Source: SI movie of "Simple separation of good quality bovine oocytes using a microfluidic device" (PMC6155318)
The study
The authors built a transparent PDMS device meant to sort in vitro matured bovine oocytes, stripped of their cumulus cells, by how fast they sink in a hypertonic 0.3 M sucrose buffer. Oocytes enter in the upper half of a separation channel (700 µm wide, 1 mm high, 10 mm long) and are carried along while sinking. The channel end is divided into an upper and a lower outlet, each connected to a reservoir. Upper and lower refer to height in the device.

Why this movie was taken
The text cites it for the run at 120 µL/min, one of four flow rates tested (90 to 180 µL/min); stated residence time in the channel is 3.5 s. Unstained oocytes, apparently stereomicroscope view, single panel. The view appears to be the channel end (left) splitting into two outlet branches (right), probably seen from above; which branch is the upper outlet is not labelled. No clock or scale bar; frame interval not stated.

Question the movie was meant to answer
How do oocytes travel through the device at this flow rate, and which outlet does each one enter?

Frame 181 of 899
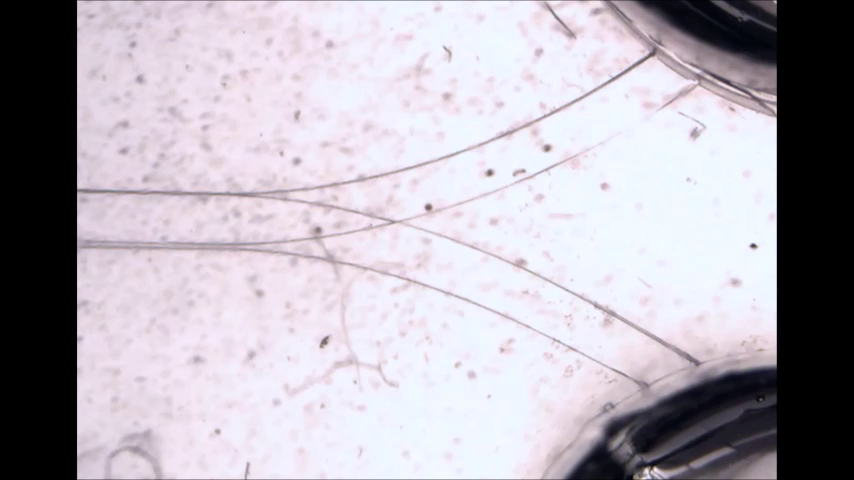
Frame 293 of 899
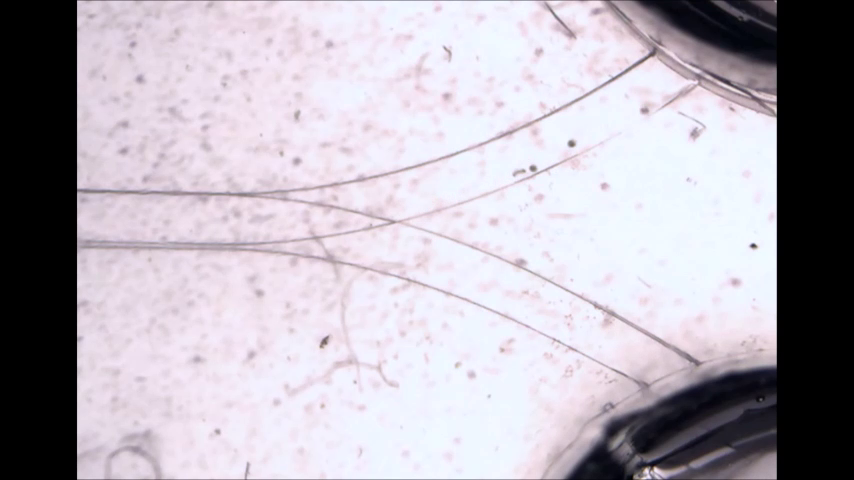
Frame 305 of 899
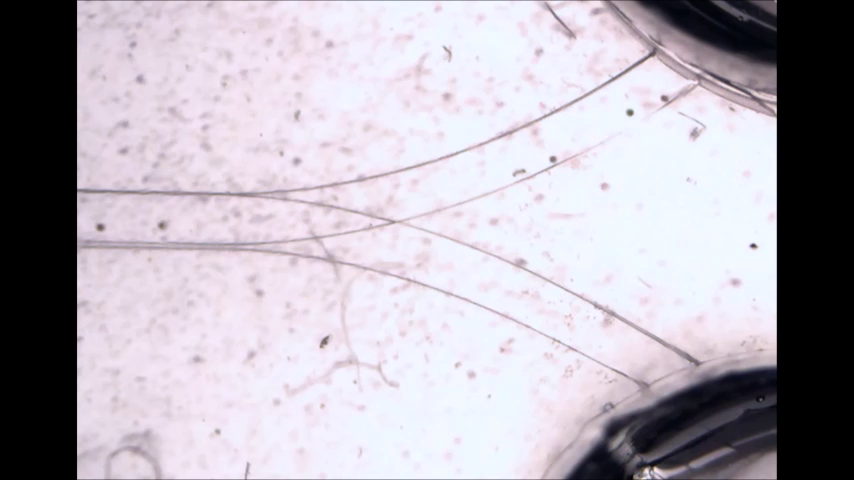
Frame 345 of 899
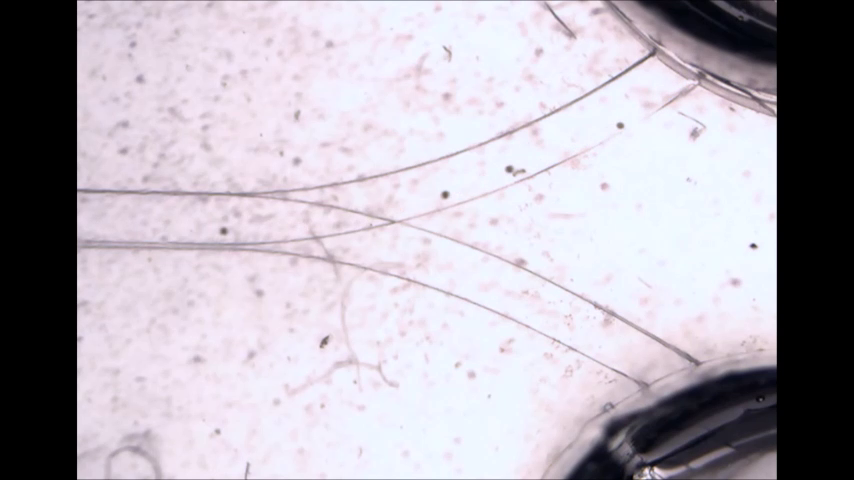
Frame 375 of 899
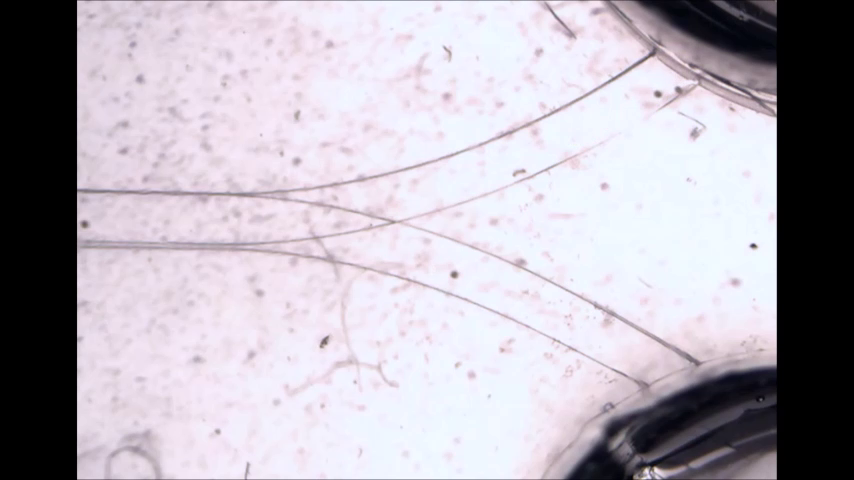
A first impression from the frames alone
Slowing tends to last in the left branch but ease in the right, which suggests left is the upper outlet. Seen and measured in the notes: several left-going oocytes (2nd, 6th, 13th, 18th, 19th, 22nd, 23rd) slowed at the split and did not clearly recover. The 13th went from about 40% to about a third of its chosen reference pace, and the 22nd/23rd from about 60% to 45-48%. Several right-going cells slowed and then partly recovered: the 5th from half to about two-thirds, the 14th from half to reaching its mouth within about 30 frames, the 21st from about 40% to about 60%. Inference: these cells are heavier than the buffer. One skimming the divider in the upper branch has it as a floor, so gravity holds it in slow fluid. One skimming it in the lower branch has it as a ceiling, so it sinks into faster fluid. That would make left the upper outlet and right the lower, which the background does not label. It would also mean sinking can be read after the split. Caveats: reference cells differ between intervals, frames repeat unevenly, left creepers also run near a side wall, and the 27th recovered only slightly.

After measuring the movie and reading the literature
Sinking egg cells slow above, quicken below
After the channel splits, 17 of 18 egg cells turning left lose speed (one stays level) and all 11 turning right gain speed, as expected if gravity keeps pulling the left ones down onto the floor of an upper outlet and the right ones away from the roof of a lower outlet.

The device sorts bovine oocytes by how far they sink before a horizontal divider splits the channel into an upper and a lower outlet. The first reader noticed that oocytes slowed by the split stay slow in the left branch but recover in the right, and argued that left is therefore upper.

The tests that would settle this, an inverted device, neutral beads and the detailed drawing Fig S1, could not be run or opened. One check goes against it: the text cites this movie for a 6:4 lower:upper ratio, but 18 of 29 oocytes go left. The mismatch is weak (Fisher p=0.07) and could be a batch effect; the last six to enter all go right.

The observation itself is clear. Of 18 left oocytes, 17 lost speed along the visible branch and one stayed level; all 11 right oocytes gained. Taken alone, 16 left and 11 right tracks show a significant trend. Shifting the windows keeps the pattern, with one to three exceptions in the less favourable ones. The movie holds and skips images unevenly, so I also compared left and right oocytes over identical image intervals: the right:left ratio rose in all 14 pairs, which share 14 oocytes. Clock errors and pump drift do not explain that.

Continued sinking is the best account, but is inferred. Changes grow with time spent in the branch, and the two slowest left oocytes are nearly level, as if resting on a floor. Side walls lower left speeds but not the trend: measured from the well-traced wall, drift predicts no effect or the wrong sign. Widths fall slightly in both branches; depth is unseen and may explain the small loss of the fastest left oocytes.

Speed alone cannot separate "left is upper, oocytes sink" from "left is lower, oocytes float". The drawing places the upper outlet to the left of the flow, the chip was viewed under a stereomicroscope, and slower flow sends more oocytes to the lower outlet. The drawing is only a schematic.

A duct model gave faster sinking for most mid-speed and fast left oocytes than for right ones, which the paper would not predict, and some impossible heights. I do not trust its absolute rates.

In the passages and figures read, the paper does not report speeds after the split. The physics is textbook, and related sorters are in print. I found no paper using this sign difference. Its value is modest: a likely label for this movie's branches.

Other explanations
Mirror reading: left is lower and the oocytes float. Speeds alone cannot exclude it. For: the 62:38 split, close to the paper's 6:4 lower:upper; and the stated buffer density of 1.11 g/ml (which looks too high for 0.3 M sucrose, established knowledge) would favour floating. Against: Fig 3, and Fig 1, where longer residence sends more to the lower outlet. About 8%.

Side-wall drag: left oocytes run nearer the inner wall (0.11-0.38 of the width) than most right ones (0.22-0.63). This adds to their low absolute speed but not to the trend, since wall distance hardly changes. R32, at 0.22, gained 39% while L8, L21 and L23, also at 0.22, lost 22-29%. Their entry speeds differ (14 against 26-27 px/tick), and a strict matched-pair test found no pairs. About 3%.

Branch geometry: width falls slightly in both branches (the inner-left wall trace is poor near x=600), which should speed up both. Depth is not visible. A depth change would slow all left oocytes by one fraction, but they range from 2 to 33% with transit time. It could account for the 5-9% loss of the fast left oocytes. About 3% as the main cause.

Inertial lift off walls: could help right oocytes, but predicts the same for left ones. Under 1%.

Frame repeats or pump drift: do not explain a changing ratio within the same image intervals.

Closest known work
Nearest: PMC6155318 (opened, source). Same device, sinking principle and drawn branch layout. What is left as new: opposite speed trends after the split in 29 tracked oocytes, and their use to label the branches.
PMC10456911 (opened, one matching passage): gravity sorting of live and dead yeast to outlets at different heights, set by flow rate. Same principle; the passage seen does not follow cells after the split.
PMC1779266 (opened, matching passages): magnetic split-flow fractionation; crossing the outlet splitting plane decides the outlet. It cites gravitational split-flow work (Springston 1987, not opened). Same splitter idea, gravity kept out of the separation axis.
PMC7760727 (opened, searched for sediment, sucrose, Iwasaki, density: no match): review of noninvasive bovine oocyte selection.
PMC9785235 (not opened, abstract only): near-wall settling in stratified fluids; no sorter.
That speed in a channel depends on height is textbook flow physics. None of ten searches turned up opposite speed trends in two outlet branches used this way.

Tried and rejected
File frames as a clock: images are held unevenly and some skipped. Defocus as a height cue: profiles similar in both branches and no sign of height. Straight-channel speed as a branch predictor: medians 34.3 left and 32.0 right just before the split (p=0.005), but confounded by sideways position and layered fluids. Apparent drift of left oocytes toward the inner wall (about -0.03 of width): not borne out from the dark outer wall; the inner trace is poor near x=600. Matched-pair filter on wall distance and entry speed: no pairs. Absolute sinking rates: rejected as measurements, since some modelled heights are below an oocyte radius. Close neighbours: seven pairs came within 14 px, so some left speeds may include interactions; no right oocyte was in such a pair.

